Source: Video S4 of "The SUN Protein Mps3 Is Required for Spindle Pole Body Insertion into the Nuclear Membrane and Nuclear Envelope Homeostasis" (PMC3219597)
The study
The authors examine the budding yeast (Saccharomyces cerevisiae) SUN protein Mps3, a membrane protein of the nuclear envelope and spindle pole body, using mutant alleles, microscopy, and chemical and genetic changes to membrane lipids.

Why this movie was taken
It is one of a set comparing cells expressing wild-type MPS3 or the point mutant MPS3-G186K from a galactose-inducible promoter, with or without added chemicals. Here GAL-MPS3-G186K cells are in raffinose plus galactose medium with benzyl alcohol, a membrane fluidizer (2% in the caption, 0.2% in the methods). HDEL-dsRed (red) marks the nuclear membrane and ER; Pus1-GFP (green) marks the nucleus. Single two-colour panel, live confocal imaging on an agarose pad at 23°C; each frame is a maximum projection of 17 planes 0.7 µm apart. The methods give imaging from 1 h to 3.5 h after galactose addition; the printed clock runs from 60.00 to 209.16 min, about 1.1 min per frame. Scale bar 5 µm.

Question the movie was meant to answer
How do nuclear shape and cell division behave over time in cells expressing this mutant in the presence of benzyl alcohol?

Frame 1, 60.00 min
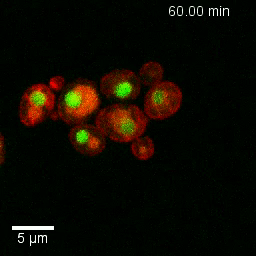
These budding yeast cells divide with the nuclear envelope intact. The spindle forms inside the nucleus from spindle pole bodies embedded in the envelope, and the nucleus must stretch through the bud neck and split between mother and daughter. The envelope is continuous with the ER, so its area depends on membrane supply and lipid composition. Mps3 sits in this membrane and helps the spindle pole body duplicate. Galactose has been driving Mps3-G186K for about an hour, and the experiment asks whether nuclei keep their shape and still divide when benzyl alcohol makes membranes more fluid.

At this point the nuclei look compact. Pus1-GFP, which fills the nucleoplasm, forms one roughly round body 1.5 to 2 µm across in each of the six whole large cells, without obvious lobes or extensions. Several cells carry buds, but none contains a Pus1 mass, so the budded cells have not yet segregated their nuclei. HDEL-dsRed outlines the cell edges, where cortical ER lies, and also fills large bodies beside some nuclei. These bodies emit in the Pus1-GFP channel too, which the cortical ER does not, so they hold more than ER lumen. They are probably vacuoles with accumulated or partly degraded reporter, or autofluorescent contents. The projection flattens depth, so small envelope folds could be hidden.

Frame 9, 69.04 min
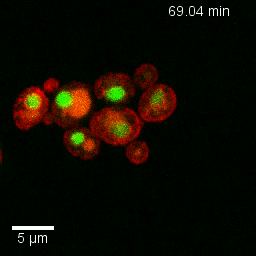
The cells are still holding their nuclei intact and undivided. All six Pus1-GFP masses remain single and compact, with none entering a bud. The lower right bud's projected area rises by only about a tenth. Nine minutes is a small part of a division cycle at 23°C on raffinose and galactose, so this pause does not yet indicate an arrest.

No nucleus clearly changes shape. The one in the upper middle cell is slightly oval, about 2.1 by 1.6 µm, but it was already close to this at 60 min, so there is no sign of spindle-driven stretching. Pus1 stays concentrated in the nuclei, so there is no sign of gross envelope rupture.

In the large cell on its left, the HDEL-dsRed-filled body beside the nucleus becomes indented, then compact again, while the nucleus stays round. That independent movement fits a vacuole better than swollen perinuclear ER, though the projection cannot settle it.

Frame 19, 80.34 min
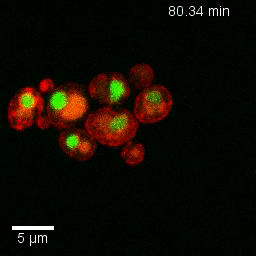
The upper middle cell is turning and repositioning its nucleus rather than dividing it. Its Pus1 mass lengthens only a little, from about 2.1 to 2.3 µm, but its long axis tilts from about 75 min and is nearly perpendicular to its former direction by 80 min, as the nucleus moves from the side next to the central cell toward the side that carries the bud. Anaphase should lengthen the nucleus much more. Cytoplasmic microtubules could be swinging it toward the neck before anaphase. Its inner side also looks flattened against a rounded, HDEL-poor region, so an organelle, perhaps a vacuole, may be pushing it to the periphery.

The other five nuclei stay compact, and no bud receives Pus1, so about 20 minutes have passed without segregation, still too short to call an arrest. Two small buds lie between the two leftmost cells; the lower one looks slightly larger, while the upper, HDEL-rich one does not. In the leftmost cell, HDEL-dsRed becomes patchier with dark gaps, suggesting its ER or vacuoles are rearranging while its nucleus stays round.

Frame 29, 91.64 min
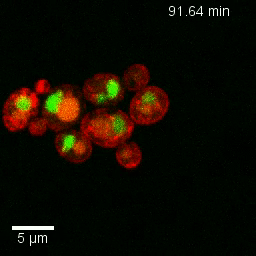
Some nuclei are now losing their compact shape. In the upper middle cell, the nucleus extends a tapered tail from about 82 min, and by 88 to 92 min the tail has become a dim lobe about 1 µm wide, joined to the main Pus1-GFP mass by a narrow neck, if at all. It stays inside the same cell and is much smaller than the main body, so it looks more like a nuclear envelope outpocketing than equal segregation, though a misplaced anaphase cannot be excluded. The tapered lower end seen at 80 min was probably its start, so the earlier change was not only turning.

Between about 84 and 92 min, the nuclei of its left neighbour and the lower left cell also become angular or tailed alongside their HDEL-filled bodies, and the central cell's nucleus begins to flatten against its own. Excess envelope, a pressing vacuole or both could cause this; in cells arrested before anaphase, the vacuole acts as a template on which an expanding envelope is shaped (PMC9375157). Pus1 remains confined, arguing against gross rupture.

The lower right bud gains about a quarter in projected area from 80 min, and the lower bud between the two leftmost cells also enlarges, without receiving Pus1: growth continues without visible segregation.

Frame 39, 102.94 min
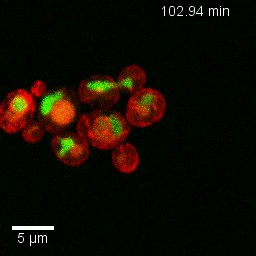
The upper middle cell is now sending its nucleus into its upper right bud, so expressing Mps3-G186K with benzyl alcohol does not block nuclear entry here. The side lobe draws back into the main Pus1-GFP mass by about 95 min, making it a transient deformation rather than a separate daughter nucleus. The nucleus then lines up with the bud neck, a tip enters at 96 min, and by 97 min Pus1 is in the bud, joined to the mother by a thin bridge. This fast step fits anaphase spindle elongation pulling an intact envelope through the neck, though the spindle is unlabelled. The bud lobe then enlarges more slowly, reaching roughly a third of the pair's Pus1 signal by 103 min; the bridge persists, so division is unfinished. The earlier turning was probably partly alignment toward this neck.

The left neighbour's nucleus curves around its HDEL-filled body to about 3.1 by 1.5 µm, the central cell's nucleus elongates along the face of its own to about 2.7 by 1.3 µm, and the lower left nucleus keeps a tail. Their shape changes therefore occur without segregation, fitting vacuolar pressure or excess envelope. The lower right bud still lacks Pus1.

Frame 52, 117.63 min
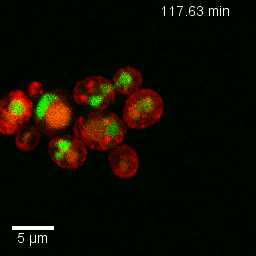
The upper middle cell has nearly shared its nucleus between mother and bud, but has not clearly separated the two parts. The mother's main Pus1-GFP mass withdraws to the far side by about 108 min, while the bud's mass rounds up and grows until the two are similar in size. This fits continued anaphase elongation with nucleoplasm flowing through the neck. From about 113 min the mother mass swings to the cell's lower edge, leaving a dimmer lobe near the neck. At 118 min a thin Pus1 thread still reaches the bud, some 20 minutes after entry; that is about when a pair in the companion wild-type MPS3 movie loses its bridge. The swing may mean that the spindle is bending or has disassembled, and the lobe may be envelope and nucleoplasm not yet resorbed. HDEL-rich clumps also appear in the mother, suggesting ER or vacuole reorganization.

The lower left nucleus pinches its tail into a small lobe within the unsplit cell, favouring an outpocketing over segregation. Its left upper neighbour keeps a crescent nucleus around its HDEL-filled body. The lower right bud grows by about a fifth in projected area since 103 min, and the lower bud between the leftmost cells also enlarges, both still without Pus1.

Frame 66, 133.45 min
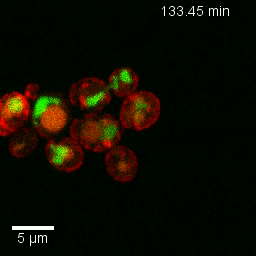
The upper middle cell has now shared its nucleus about equally, with half of the pair's Pus1-GFP signal in the bud, yet the two halves remain one connected nucleus about 36 minutes after entry. The mother's dim lobe merges into a tapered arm, so that by about 125 min both masses point at each other through the neck and the bud's mass sits at its far side. This realignment fits a spindle still pulling the nucleus straight, which weakens my suggestion that it had disassembled, though only a spindle marker could tell. From about 128 min a dimmer lobe forms on the bud side of the neck, perhaps nucleoplasm or slack envelope passing through. The bridge stays well above the signal at this neck before entry. Distribution of nucleoplasm is therefore complete or nearly so, while final separation looks slow or delayed.

The lower left nucleus reabsorbs its small lobe by about 131 min, then becomes angular again, supporting a reversible outpocketing. Its upper neighbour's nucleus stays wrapped around the HDEL-filled body with thin horns. The lower right bud and the bud below the two leftmost cells enlarge slightly, still without Pus1.

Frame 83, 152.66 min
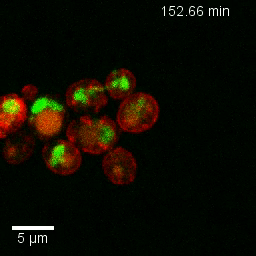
The upper middle cell still has not split its nucleus, about 55 minutes after it entered the bud. The mother's nucleus rounds up near the neck by about 137 min. Its bright Pus1-GFP mass then moves away, leaving a dimmer lobe on the neck side by about 144 min. At 153 min that lobe tapers into a Pus1 strand running to the neck, so the two halves probably still share nucleoplasm. One pair in the companion wild-type MPS3 movie loses its bridge about 20 minutes after entry, whereas a pair in the mutant movie without benzyl alcohol keeps one for nearly 90, so this cell behaves like the untreated mutant. Delayed spindle disassembly or membrane fission could explain it. The bud's nucleus also has a dimmer lobe facing the neck. These paired lobes could be slack envelope or trailing nucleolus, which segregates last and may hold less Pus1; neither is labelled here.

Its left neighbour's crescent-shaped nucleus becomes bilobed around the HDEL-filled body from about 140 min, and the lower left nucleus stretches along its own. Neither enters a bud, supporting persistent deformation without segregation. The lower right bud and the bud below the two leftmost cells still lack Pus1.

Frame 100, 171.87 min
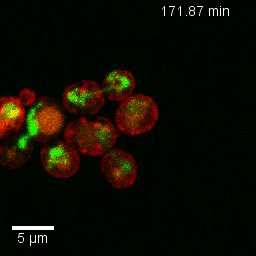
Two more cells now send their nuclei into buds, so segregation is not blocked in cells expressing Mps3-G186K with benzyl alcohol. The central cell's nucleus lengthens toward the lower right bud's neck by 156 to 158 min, and a small Pus1-GFP tip sits in the neck for about five minutes. It then extends into the bud as a thin strand at 164 to 165 min, and the bud soon holds a dim mass. That bud had more than doubled its projected area since 60 min, so it waited long without a nucleus.

In the upper middle cell's left neighbour, the crescent nucleus slides around the HDEL-filled body between about 166 and 168 min and pushes a narrow tip into the bud below. By 172 min a bright lobe lies inside, still joined to the mother's. This speed fits anaphase pulling a deformed but intact envelope, so that nucleus's long deformation was not a failure to segregate.

The upper middle cell still shows a bridge about 75 minutes after entry, with its Pus1 evenly shared, suggesting that its delay comes after nuclear entry, at spindle disassembly or membrane fission. Its bud's nucleus curls around a Pus1-poor centre, perhaps a vacuole or nucleolus. The lower left nucleus becomes more compact, then lobed again, without dividing.

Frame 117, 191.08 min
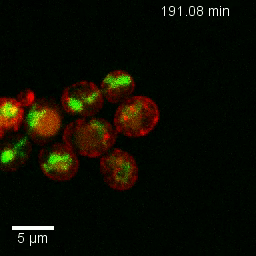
The upper middle cell's left neighbour has moved much of its nucleus into the bud below within about 10 minutes. Pus1-GFP in the bud grows quickly to about 180 min, then levels off as a bright mass on the bud's far side, trailing a dim arm to the neck. The mother's long crescent shortens to a compact patch against the HDEL-filled body and withdraws from the neck by 188 min. This fits anaphase drawing envelope and nucleoplasm through together. The bridge thins to less than half its earlier strength but remains above the signal at this neck before entry, so the halves are still joined. Much of the earlier crescent was therefore reversible.

The upper middle cell shows the same pattern, a bright mass with a dimmer neck-side arm, so this trailing region is not peculiar to one nucleus. It could be slack envelope or late-segregating nucleolus. Its bridge is about as strong as it was half an hour ago, about 95 minutes after entry, so fission has not visibly happened.

The central cell and its bud keep dim, irregular Pus1 masses. Their bridge fades after about 175 min, and the faint strand left in the neck is too weak to show whether they have separated. The lower left nucleus stays lobed and undivided.

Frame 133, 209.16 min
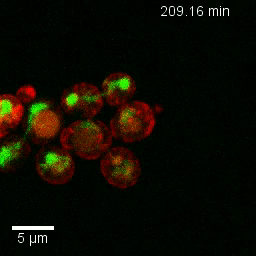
The two brighter nuclei already drawn into buds still have not separated from their mothers. In the upper middle pair, a fine Pus1-GFP bridge through the neck persists to 209 min, about 110 minutes after entry, although the Pus1 has been evenly shared for over an hour. Its left neighbour's nucleus again spreads a thin tail around the HDEL-filled body to the neck, and a continuous strand reaches the bud, whose far side is leaving view. Both fit a delay in spindle disassembly or membrane fission, though neither is labelled. The central pair is too dim to judge.

The undivided lower left nucleus also has a bright round part and dimmer lobes, so this organization does not require passage through a neck. It could be nucleolus or an envelope expansion partly excluding Pus1.

The rightmost cell starts a small HDEL-dsRed-containing bud around 203 min, so new cycles can still begin. The small HDEL-rich bud beside the leftmost cell, the one that has barely grown, still lacks Pus1. Overall, nuclei remain misshapen and separate slowly, but segregation is not abolished. The companion wild-type MPS3 movie has rounder nuclei for most of its course and one quickly separated pair, while the untreated mutant movie has misshapen nuclei and one pair bridged for nearly 90 minutes. This points to the mutant rather than benzyl alcohol, but without treated wild-type cells the two cannot be separated.

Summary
Budding yeast divide with a closed nuclear envelope: an intranuclear spindle must stretch the nucleus through the bud neck, and the envelope must supply membrane, change shape and then be cut. At 60 min, Pus1-GFP filled six compact, roughly round nuclei, and no bud held one. From about 82 min some nuclei became tailed, lobed, flattened or crescent-shaped, often against HDEL-dsRed-filled bodies that are probably vacuoles, since they also emit in the GFP channel while cortical ER does not. Several of these deformations reversed. The upper middle cell's nucleus entered its bud by 97 min, the central cell's by 165 min and the left neighbour's by about 169 min. These entries took minutes, as expected for spindle-driven anaphase, although the spindle is unlabelled. Separation was slower: the upper middle pair shared Pus1 equally by about 133 min, yet its bridge lasted to 209 min, and the left neighbour's pair was also still bridged. The central pair was too dim to judge. The lower left nucleus became lobed without dividing, the leftmost stayed fairly round and undivided, and the rightmost cell began a bud around 203 min. Pus1 stayed largely nuclear throughout, arguing against gross envelope rupture.

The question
The movie answers this partly. With Mps3-G186K and benzyl alcohol, nuclei start compact (60 min), and several become lobed or curved (91.64 and 117.63 min) and remain irregular at 209.16 min. Division is not abolished: three of six nuclei enter buds (117.63 and 171.87 min), but two pairs still appear connected at the end. Growth continues: the lower right bud more than doubles in projected area, and one cell starts a new bud. In the companion movies, a wild-type MPS3 pair loses its bridge about 20 minutes after entry, and a mutant pair without benzyl alcohol after nearly 90. Benzyl alcohol therefore does not visibly restore prompt separation here, and nuclei look no rounder than in the untreated mutant. Other work links this mutant to expanded, multilayered nuclear membrane and halted mitosis (PMC7058695). Wild-type nuclei also become somewhat less round late in their movie, so long imaging or culture on the pad may contribute. One or two divisions per movie, projected depth, no treated wild type and the uncertain dose (2% or 0.2%) limit the conclusion.

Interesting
1. Nuclei develop a bright Pus1 part and a dimmer lobe, both in segregating cells and in the undivided lower left cell (209.16 min). The dim lobe could be nucleolus or expanded envelope; in mid-mitotic arrest, envelope expansion occurs at the nucleolus and is shaped by the vacuole (PMC9375157). I am confident of the pattern but not its identity; a nucleolar marker such as Nop1, a vacuole dye and electron microscopy would test it.

2. The upper middle pair stays bridged for about 110 minutes after nuclear entry, suggesting late spindle disassembly, lagging chromatin or failed membrane fission. I am confident of the bridge, which stays above the neck's signal before entry, but not of the cause. Tubulin and histone markers, with photobleaching of one half to test exchange, would distinguish these.

3. A small HDEL-rich bud beside the leftmost cell grows little from 60 to 209 min and never receives Pus1, while that cell's nucleus stays round. This could be a pre-anaphase arrest, perhaps from failed spindle pole duplication. My confidence is low, because its mother is uncertain and the leftmost cell partly leaves view. Spc42 and tubulin imaging, with and without a checkpoint deletion (mad2), would test it.

